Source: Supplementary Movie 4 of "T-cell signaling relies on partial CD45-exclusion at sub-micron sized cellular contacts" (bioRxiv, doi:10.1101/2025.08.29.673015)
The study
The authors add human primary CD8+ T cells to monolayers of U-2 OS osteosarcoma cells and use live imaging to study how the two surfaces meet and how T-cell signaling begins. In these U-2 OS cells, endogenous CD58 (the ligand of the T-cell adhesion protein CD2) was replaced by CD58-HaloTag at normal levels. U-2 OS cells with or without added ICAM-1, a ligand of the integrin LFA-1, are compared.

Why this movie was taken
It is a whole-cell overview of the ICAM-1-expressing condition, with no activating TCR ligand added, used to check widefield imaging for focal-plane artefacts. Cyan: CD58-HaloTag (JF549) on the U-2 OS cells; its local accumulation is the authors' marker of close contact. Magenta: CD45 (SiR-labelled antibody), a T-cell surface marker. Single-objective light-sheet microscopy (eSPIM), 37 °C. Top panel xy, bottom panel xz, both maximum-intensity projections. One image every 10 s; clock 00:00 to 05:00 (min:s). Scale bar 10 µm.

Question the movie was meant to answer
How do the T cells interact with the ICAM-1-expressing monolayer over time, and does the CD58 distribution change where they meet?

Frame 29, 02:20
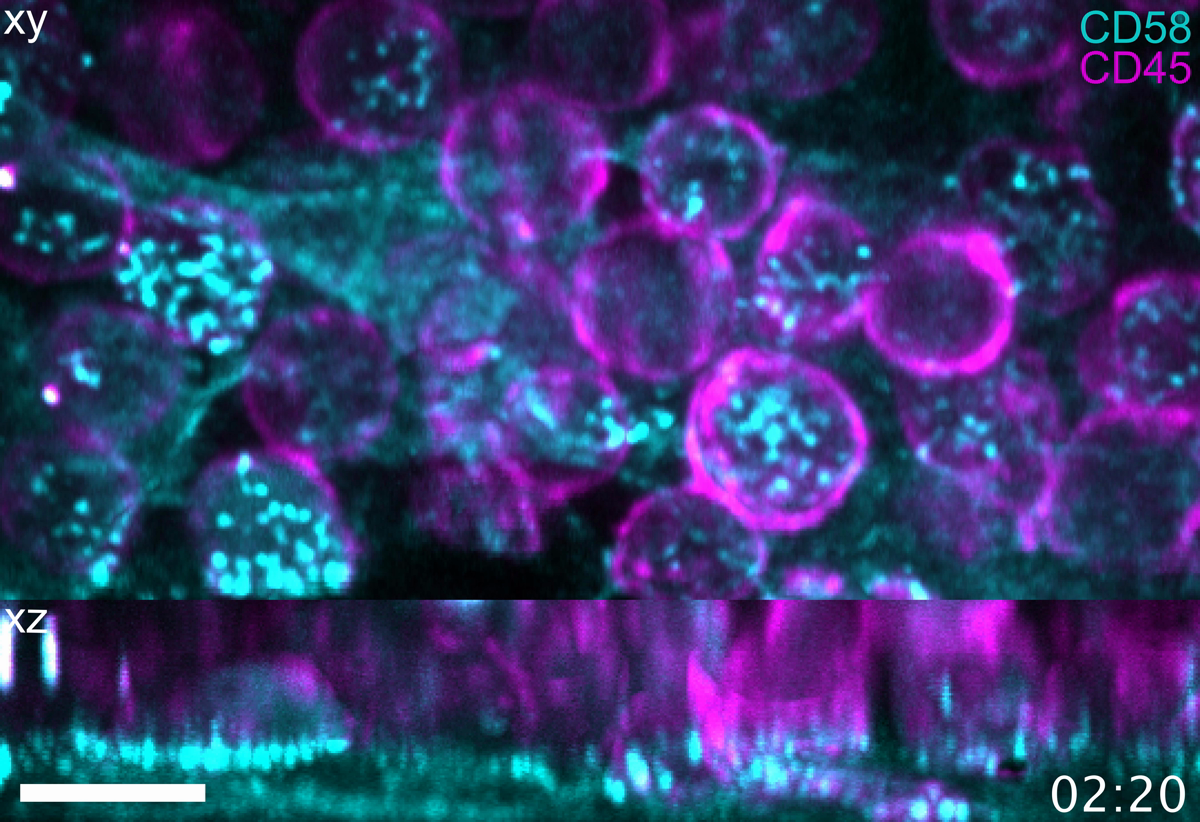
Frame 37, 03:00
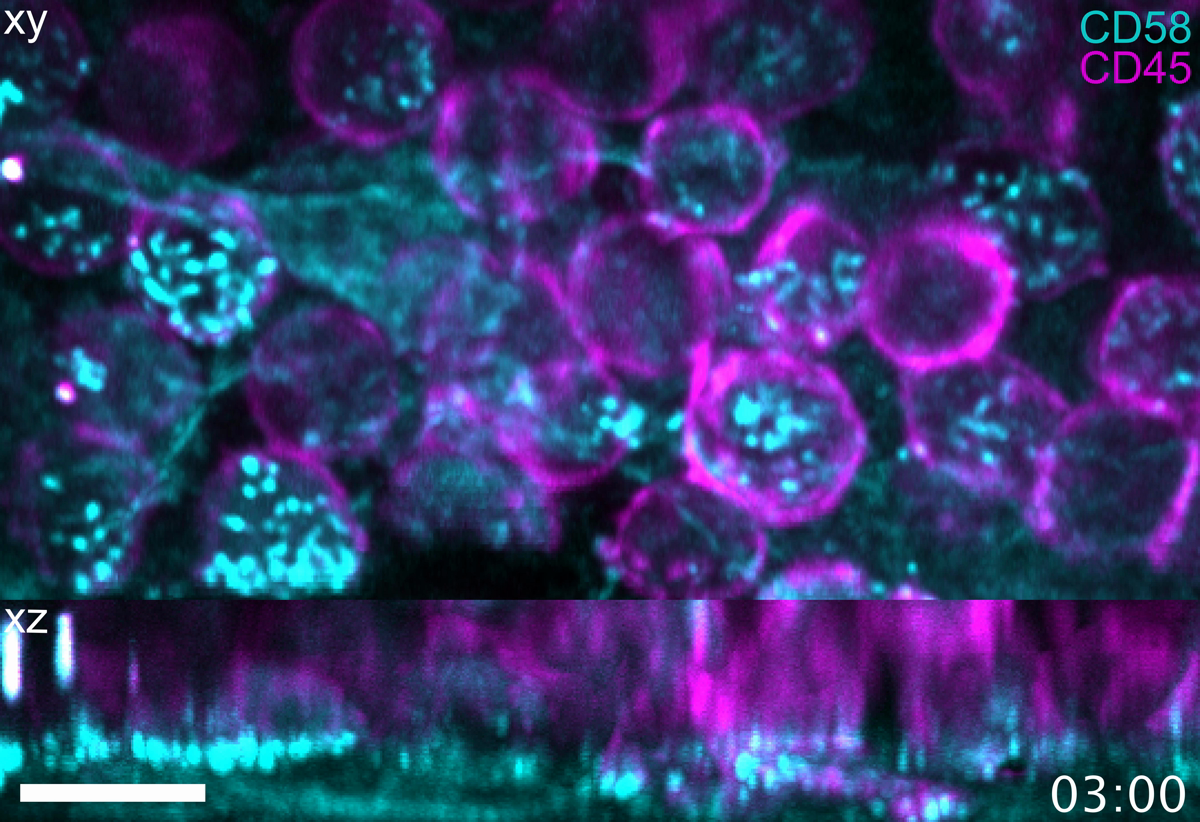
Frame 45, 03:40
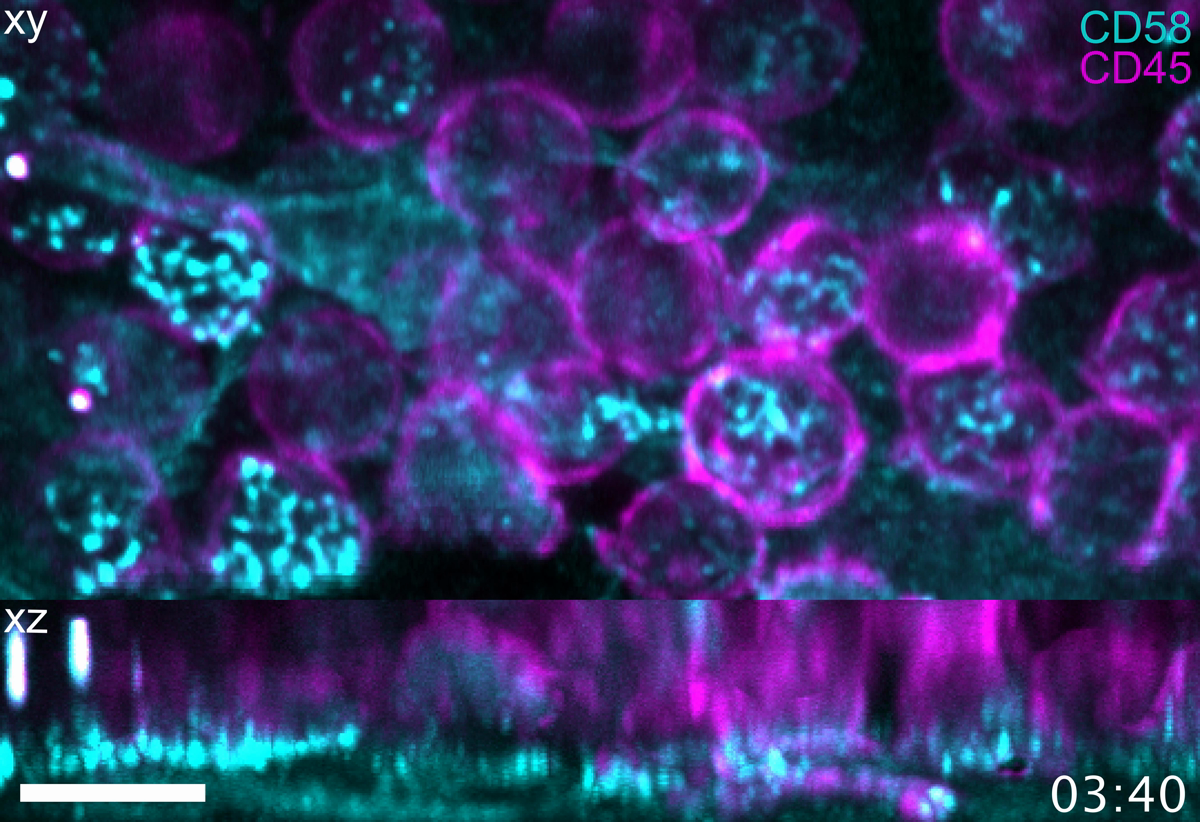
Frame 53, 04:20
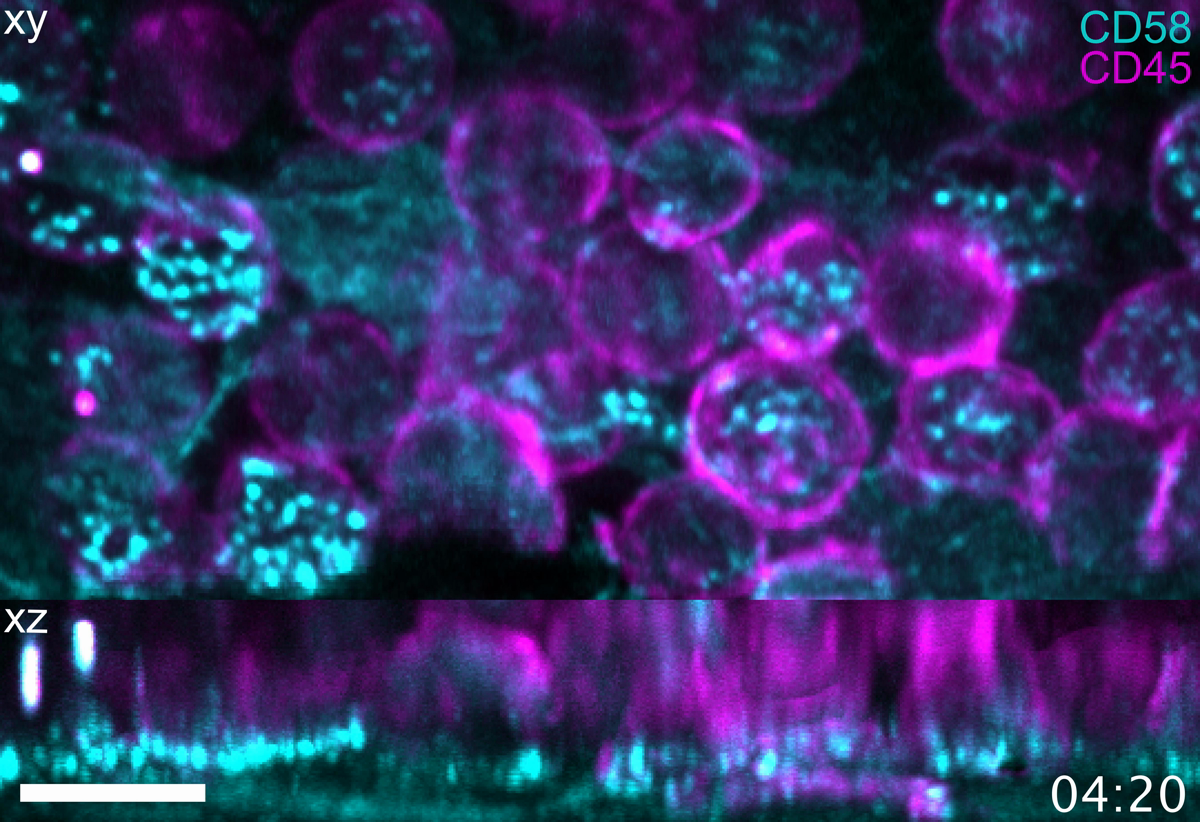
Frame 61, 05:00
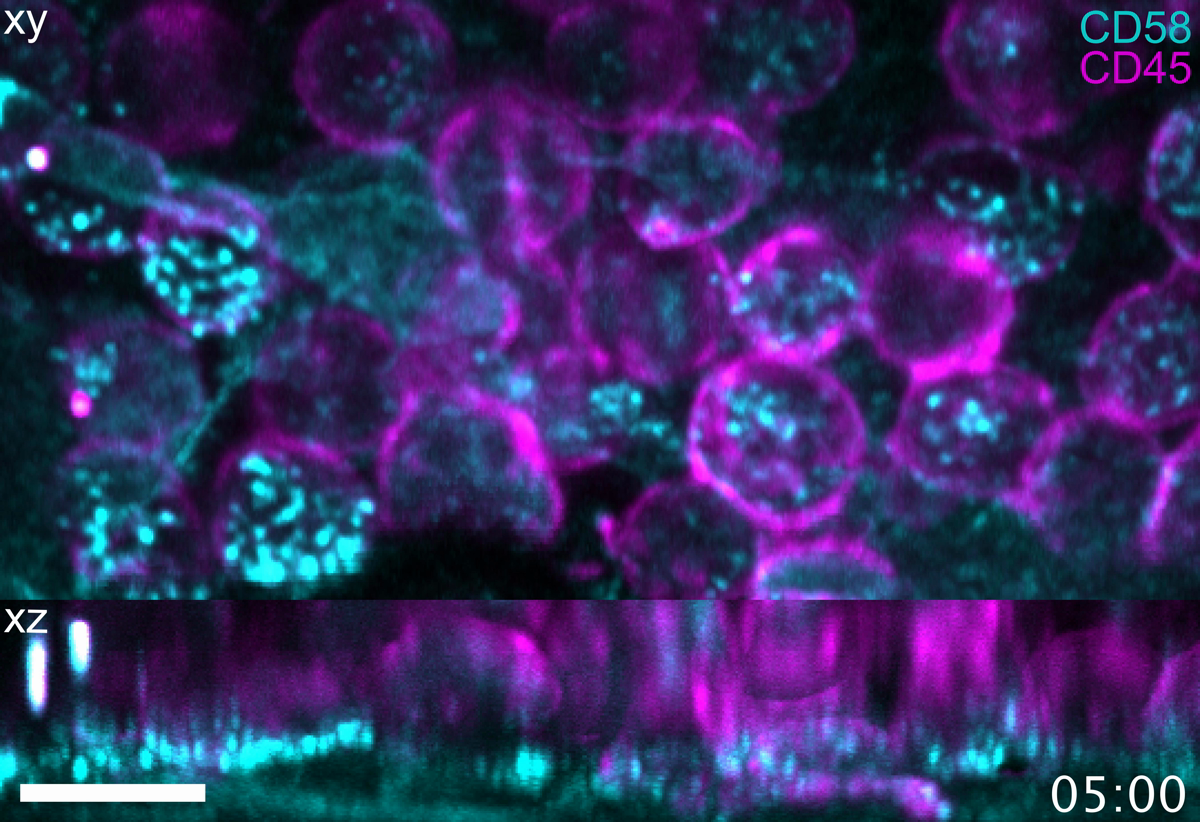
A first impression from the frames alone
CD45 appears where a bright CD58 cluster has dimmed. Frames: a compact bright CD58 cluster at the cell's lower side at 02:00 breaks into spots by 02:40-03:00. From about 03:10 a CD45-rich patch overlaps the same site, and by 05:00 CD45 dominates it with only dim CD58 spots. Established: close contacts tend to exclude CD45. Inference: this may be the reverse step, CD45 re-entering as the gap reopens. That order would matter for how long a contact can shield phosphorylation. CD58 bleaching and projection of the rim onto the base are real alternatives.

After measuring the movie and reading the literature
CD45 patch sits beside the dimmed CD58 cluster
In the one T cell concerned, a bright spot of the surface protein CD45 does appear late, but at the cell's edge, about 1.4-2 micrometres from where the bright adhesion (CD58) cluster had been and among CD58 spots that persist, so the movie does not show CD45 flowing back into a dissolved contact.

The decisive tests, basal slices and a membrane dye, cannot be run on this projected movie. What follows concerns one event in one cell.

T cells touch these U-2 OS cells through small contacts marked by CD58, and such contacts partly exclude the large phosphatase CD45. The first reader saw a CD58 cluster fade and a CD45-rich patch take its place, and suggested CD45 flowing back as the gap reopened.

Both events are there, but at different places. The CD58 cluster is compact at 02:00 and broken up by 03:00; the CD45 spot is clear at 04:50-05:00. They lie about 2.0 um apart, or 1.4 um after following the drifting cell. At the old cluster site CD58 falls from 4.8 to 1.4 times the field median, while CD45 is 71 at 02:00 and 53-58 at 05:00. Nor does the contact simply dissolve: normalised CD58 area in that quadrant is 2.6 and 2.4 um2, and puncta re-form nearer the rim. That rim was as bright in CD45 at 02:00 (246) as at 05:00 (247).

Some results go the other way. CD45 at the old site dipped at 02:40-03:00 and returned at 03:20-03:40 (41/48 to 65/82), which the rest of the base did not do; but it was just as high, 65/79, when CD58 was brightest, so this is not recovery from an excluded state. CD45 under the moving CD58 mask exceeded every rotated copy of the mask on the open rim in 11 of 11 images from 03:20, and in the last two was 1.29 and 1.65 times CD58-poor pixels at matched radius. Projection of the side wall alone is therefore not enough; some local CD45 excess beside the contact is likely.

My reading is that contacts migrated towards an edge where a CD45-rich wall, fold or neighbouring cell brightened, and the two places were merged by eye. The displacement is seen; the source of the excess is untested.

In five other movies dimming CD58 spots showed no clear CD45 gain, but these projections do not reveal even the exclusion the authors measured in single planes, so that negative is weak.

The preprint uses this movie to rule out focal-plane artefacts, and its figure of this field stops at 160 s. Neither it nor the two other papers opened describes CD45 return in the passages read. The idea is testable elsewhere; this movie gives no sound evidence for it.

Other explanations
(a) CD45 re-entry as the gap reopens: about 8%. For: old-site CD45 rises 41/48 to 65/82 between 02:40-03:00 and 03:20-03:40, not shared by the rest of the base. Against: CD45 was as high (65/79) when CD58 was brightest, so there was no excluded state to reverse; CD58 puncta persist; the bright patch is elsewhere.

(b) Projection of the side wall only, no local excess: about 10%. For: distance to rim falls as CD45 rises. Against: rotated-mask test, 11 of 11 late images.

(c) CD58 bleaching alone: about 1%. Field median falls about 38% from 00:50 to 05:00, but spots re-form.

(d) Within the best reading, the neighbouring T cell abutting this edge may add CD45; not separable, and the rotated-mask arc excludes such abutting edges, which may inflate that comparison.

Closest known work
Nearest: source preprint 10.1101/2025.08.29.673015 (opened, passages and figures): same system, partial CD45 exclusion at standing contacts; no reverse step found.

PMC10036606 (opened, passages): CD2/CD58 contacts on bilayers exclude about 40% of CD45, with a kymograph of persistent exclusion. Differs: bilayer, not a cell; no re-entry in the passages read.

PMC5821895 (opened, passages): TCR-CD45 depletion zone forms within seconds on coated coverslips in Jurkat cells. Differs: formation, not reversal.

PMC8222282 and PMC11969063: abstracts only, not opened; CD45 pre-exclusion from microvillus tips, and a review of close contacts.

Left as new: nothing established by this movie; CD45 return at dissolving contacts remains an untested idea.

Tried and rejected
Tests the claim needs that cannot be run: basal slices, membrane dye (not in the movie). Run: same-site CD45 in image and cell frames (no net rise 02:00 to 05:00, but a dip and return); CD58 loss after normalisation (mostly rejected); inner mask pixels (73 vs 75, but 103 at 04:50); rotated and same-sector masks (came out against geometry alone). A shared base-wide fluctuation as cause of the dip and return: rejected, r = 0.04 and 0.24. Lower-left rim CD45 vs CD58, r = -0.22 over 21 images: weak, in the direction of the reader's claim, not taken as evidence. First event-average counted saturated plateaus repeatedly, replaced; spot-frames are not independent, so standard errors are not used. xz panel unusable for one cell.

